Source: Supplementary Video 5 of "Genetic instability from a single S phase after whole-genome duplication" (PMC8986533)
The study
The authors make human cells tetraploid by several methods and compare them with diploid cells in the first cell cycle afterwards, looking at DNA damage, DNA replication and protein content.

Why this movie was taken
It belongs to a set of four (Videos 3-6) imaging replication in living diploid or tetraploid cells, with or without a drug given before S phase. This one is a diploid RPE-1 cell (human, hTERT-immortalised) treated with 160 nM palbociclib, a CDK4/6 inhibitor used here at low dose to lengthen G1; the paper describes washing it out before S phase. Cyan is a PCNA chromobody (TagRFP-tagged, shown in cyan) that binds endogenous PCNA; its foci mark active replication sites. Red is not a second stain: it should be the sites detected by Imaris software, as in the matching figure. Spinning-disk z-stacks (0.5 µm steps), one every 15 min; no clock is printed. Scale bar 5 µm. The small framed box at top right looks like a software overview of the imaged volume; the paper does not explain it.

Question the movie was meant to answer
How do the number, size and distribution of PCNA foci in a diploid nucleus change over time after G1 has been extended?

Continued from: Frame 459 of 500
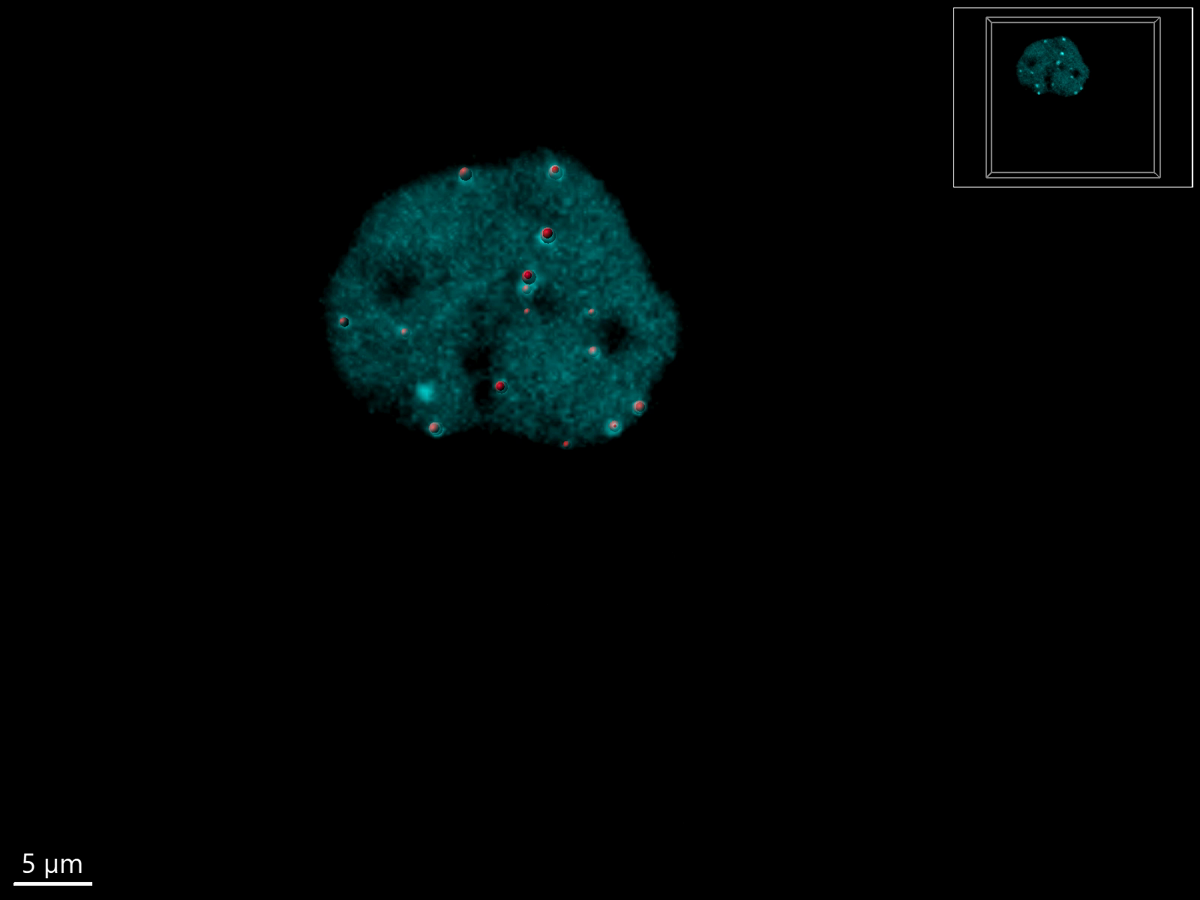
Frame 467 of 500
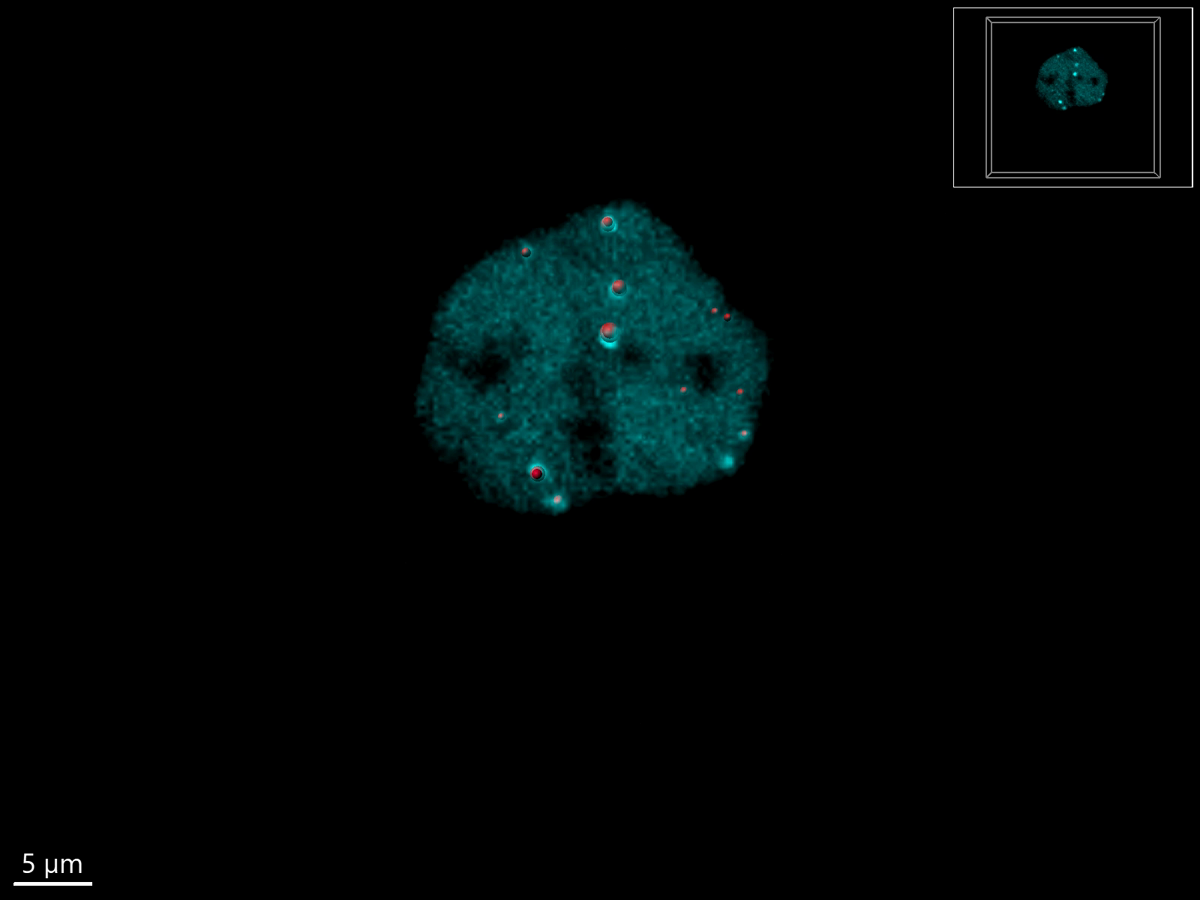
The nucleus is holding on to its last replication domains at the end of S phase. Accepted sites slip only from about 15 to 12, so the decline has nearly levelled off. PCNA is otherwise an even nucleoplasmic pool, and the losses are weak sites, including those beside the cleft and along the rim. A few tiny new sites at the side-lobe rim are probably threshold flicker or brief local loading.

The survivors keep their relative positions as the nucleus travels about 7 µm and turns slightly, suggesting they are anchored in particular chromatin domains. Three lie between the pole opposite the cleft and the centre; because the nucleus has turned, this pole is not the earlier far end. At the centre two close sites give way to one larger, brighter one, probably because they merge or overlap in depth while clamps remain loaded. The patch inward from the basal rim is now accepted, whereas one at the opposite basal corner loses its site but keeps its PCNA, so the count still misses some accumulation.

This slow tail fits late heterochromatin copying, though PCNA retained at repair sites is possible. G2 is still not established.

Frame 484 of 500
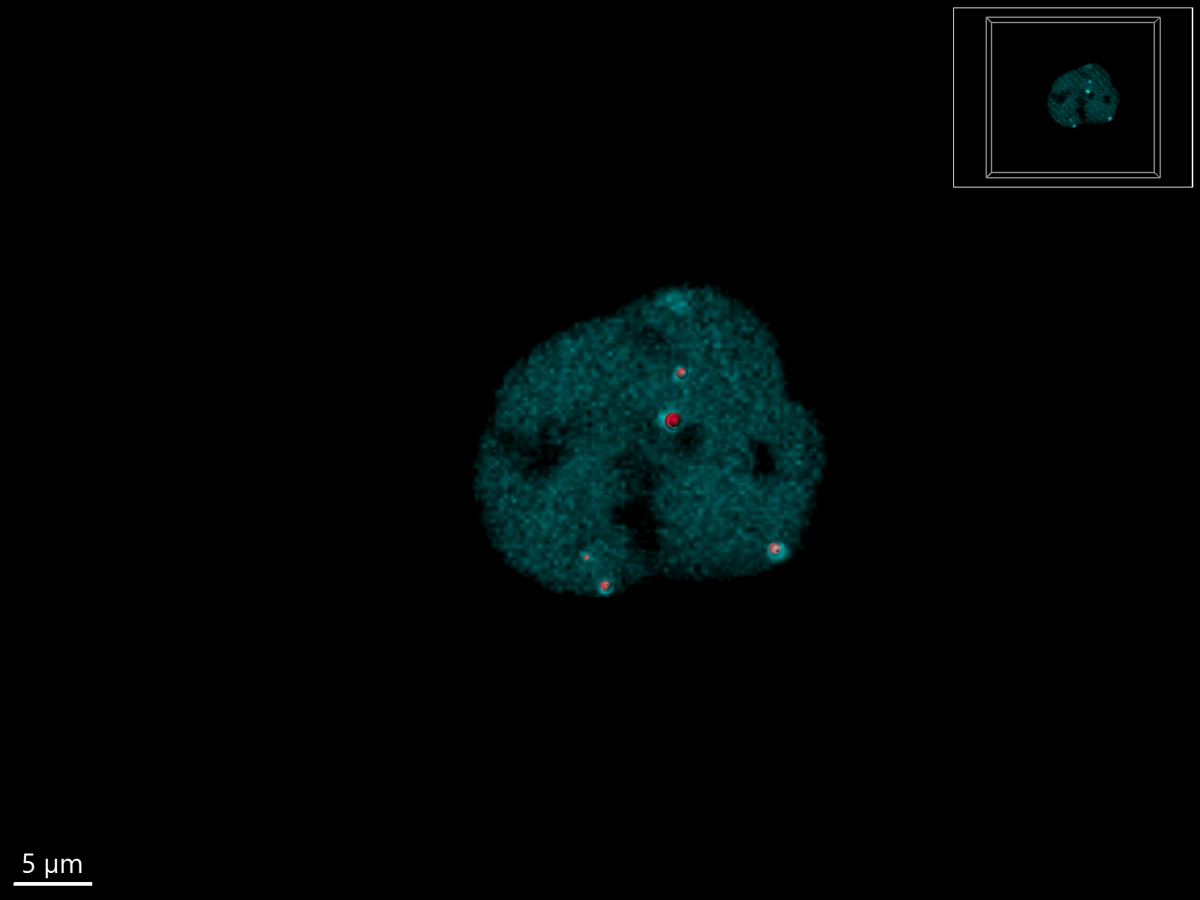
The nucleus is completing its last replication domains, one at a time. Accepted sites fall from 12 to nine and then five, while PCNA elsewhere stays an even nucleoplasmic pool. That pool dims by about 15%, so released clamps do not visibly brighten it; focus depth or bleaching could contribute. The focus at the pole opposite the cleft stays bright at first, then loses its site and spreads into a faint patch, as expected when most clamps there are unloaded. The focus inward from the basal rim shrinks more gradually to a tiny site. The small side-lobe sites disappear, so they were flicker or brief loading.

The opposite basal corner brightens and regains a site before weakening a little, so late loading probably continued there. The central site, beside a small void that is probably a nucleolus, outlasts most others and remains the largest. This fits slow copying of perinucleolar heterochromatin, though PCNA retained at repair is still possible.

The nucleus shifts about 6–7 µm, mostly late, with the survivors keeping their relative positions. With five sites left, G2 is close but not reached.

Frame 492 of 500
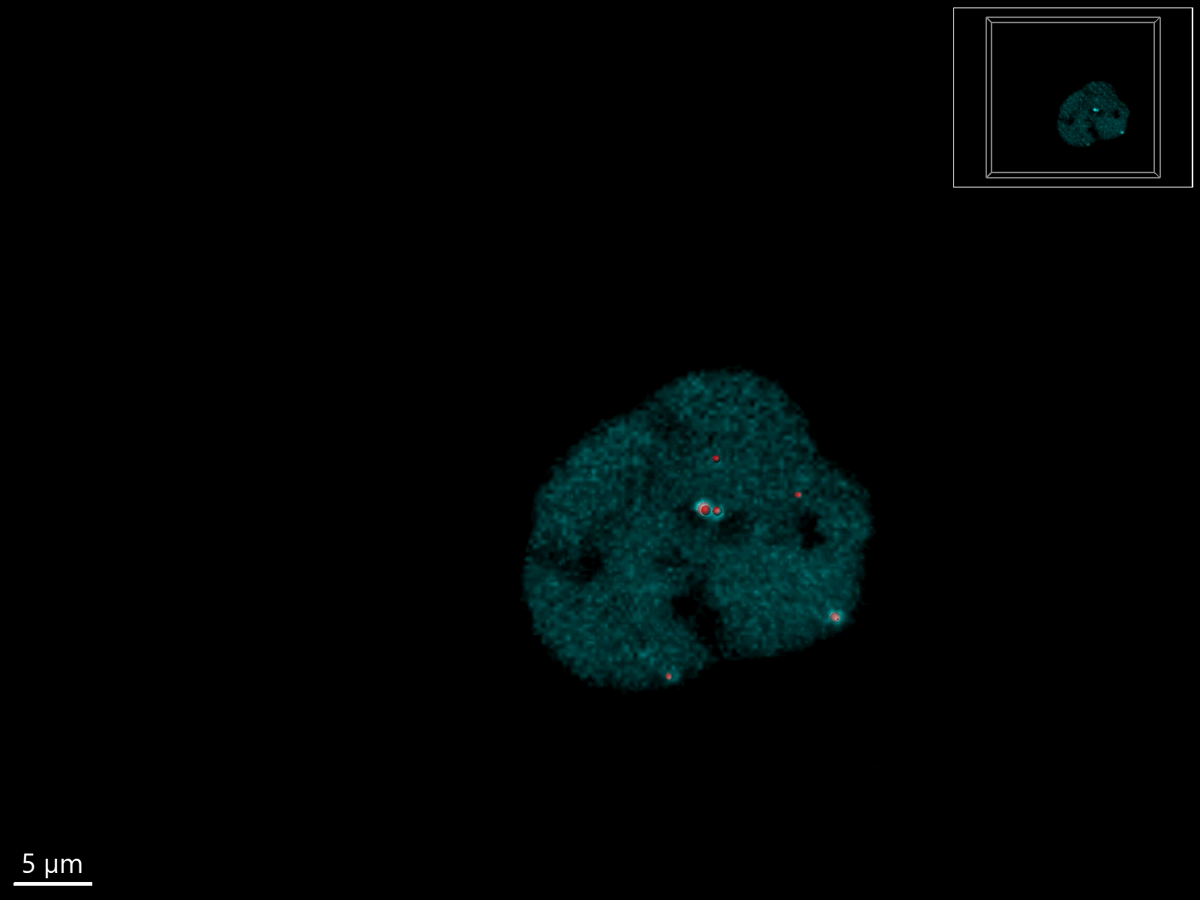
The nucleus keeps emptying its last replication domains while PCNA elsewhere stays an even nucleoplasmic pool that dims by about another tenth. The count goes from five to six, but this is not renewed firing: the central focus now resolves into two sites, and a tiny new site near the side-lobe void has no clear PCNA around it, so it is probably flicker.

The peripheral domains are nearly spent. The faint patch at the pole opposite the cleft has dispersed, the tiny site inward from the basal rim is gone, and the basal rim focus beside the cleft shrinks to a weak remnant. The focus at the basal edge of the side lobe dims slightly but persists, so some clamps there are still loaded.

The central domain remains brightest. Its split suggests that the earlier single site was two close clusters overlapping, probably late perinucleolar heterochromatin, though repair-retained PCNA is still possible.

The nucleus moves about 6 µm, with the survivors and voids keeping their arrangement. G2 is still not reached.

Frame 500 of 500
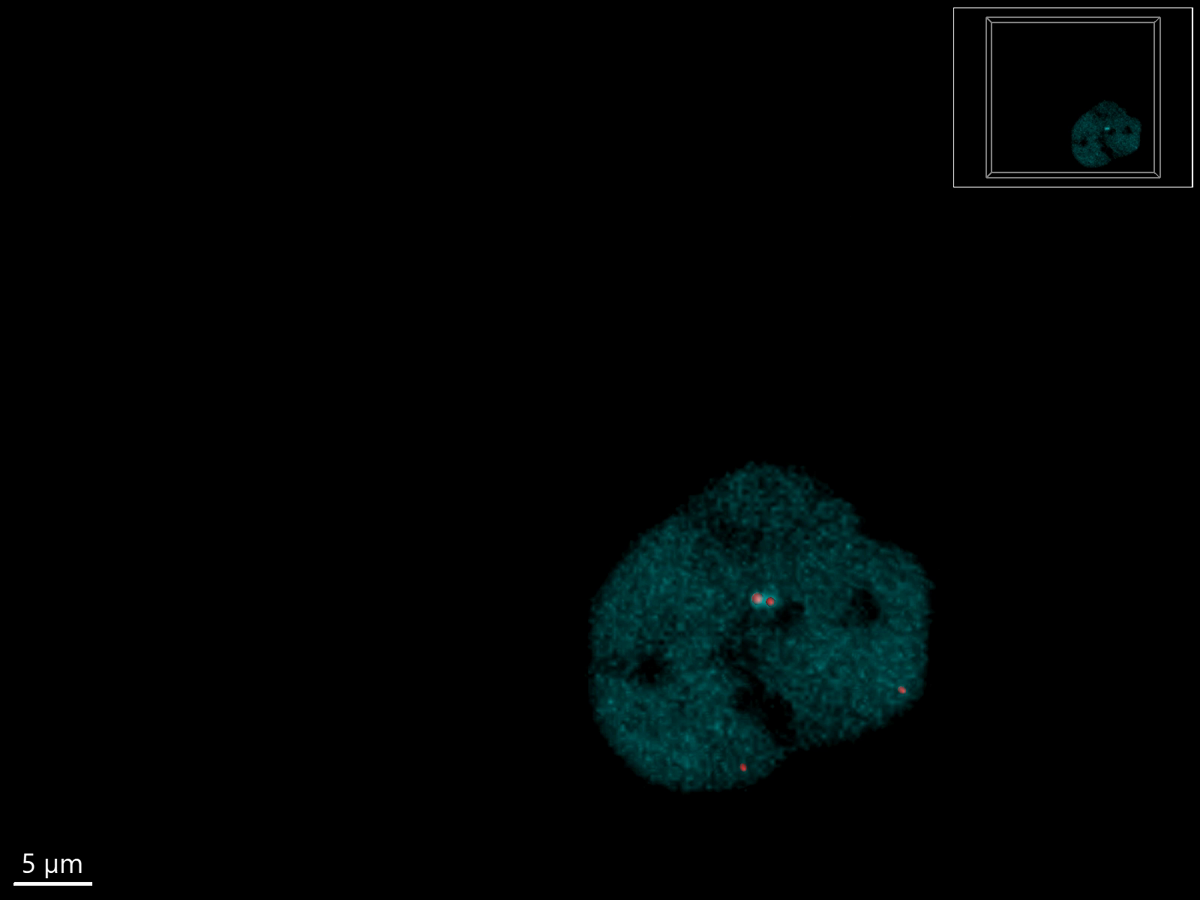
The nucleus has all but finished S phase: accepted sites fall from six to four as its last loaded PCNA disperses. The even nucleoplasmic pool does not gain visibly from this; it dims a little further, through depth, bleaching or a falling chromobody or PCNA level. The focus at the basal edge of the side lobe, among the most persistent at the rim, loses its bright PCNA and keeps only a tiny site, so its domain is probably nearly copied. The basal rim site beside the cleft also has almost no PCNA around it. The site near the side-lobe void and another small one above the centre disappear, as expected for flicker or weak remnants.

The central pair shrinks and dims but remains two sites beside the small void, which supports two separate clusters. Its fading fits perinucleolar heterochromatin finishing replication, though repair foci could also resolve this way.

The nucleus travels about 7 µm, with survivors and probable nucleoli keeping their arrangement. Over the movie, this diploid nucleus goes from scattered small foci, through a peak near 165 with staggered large domains, to almost none; G2 is imminent but not shown.

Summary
This diploid RPE-1 nucleus copies its DNA domain by domain. PCNA clamps load at clustered forks and are released as each domain finishes. The file shows 61 different stacks, each held for eight or nine frames, so at 15 min per stack it covers about 15 h.

At frames 1–118 (about 3.5 h) PCNA changes from faint patches to an increasingly smooth mesh, and G1 cannot be separated from early S. From frame 184 sites stay near 40 or more, which favours S phase; from there to the end is about 9.5 h. By 259, sites exceed 90 and line the rim, where lamina-associated chromatin usually replicates later. At 301–392 sites climb to about 150–170 while large domains brighten and fade on different schedules, consistent with heterochromatin replication. By 426 about 70 sites remain as PCNA becomes an even nucleoplasmic pool, probably through unloading. Sites fall to about 15 at 459 and four at 500, where G2 is imminent but not shown.

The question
Partly answered. After an early bump to about 40 that soon falls back, accepted foci rise unevenly from about 20 (frame 118) to 95 (259) and about 165 (351), hold near 150 to 392, then fall to 70 (426), 15 (459) and four (500). They begin small and scattered, and large foci are most evident at 359–417, alongside many small ones. The rim has its largest share of PCNA at 259–309; afterwards the interior domains dominate. The last foci lie mainly at the rim or beside probable nucleoli, ending with a central pair.

Early numbers are least reliable, because dense foci may be undercounted and diffuse PCNA can mimic a mesh. Counted the same way, the untreated diploid nucleus follows a similar course and peaks near 155, whereas the tetraploid nuclei peak near 210 (untreated) and 250 (treated). With one nucleus per condition, no effect of longer G1 on the diploid can be claimed.

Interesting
First, the central domain is the brightest survivor and ends as two sites beside a void (492–500). It did not simply persist: sites there shrink to tiny ones at 451, then one large site stands there by 467. It could be perinucleolar heterochromatin replicating last, PCNA at repair sites, or movement in depth. The regrowth is clear; its identity is uncertain. EdU pulses with nucleolar, H3K9me3 and γH2AX staining would separate these.

Second, nucleoplasmic PCNA is nearly absent at frame 1, brightest at 434–467, and about 30% dimmer by 500. The other three movies also start nearly dark, and in HeLa cells tagged PCNA rises from G1 into S and then plateaus in G2 (PMC11311332), so a real early rise is plausible, added to unloading. The late dimming is not predicted; it also occurs in the treated tetraploid but not clearly in the untreated cells. Bleaching, depth or chromobody level could cause it. Raw intensity alongside endogenously tagged PCNA would test this.

Third, the nucleus moves about 27 µm in the last 1.25 h (459–500), against a path of about 19 µm in the previous 6 h. It was also mobile before frame 118, so mid S is the quiet period. The untreated diploid and treated tetraploid also move late, but the untreated tetraploid does not. Migration could resume as S phase ends, but stage drift is possible, so confidence is low. Tracking many cells against fixed beads, with a cell-cycle reporter, would test the link.

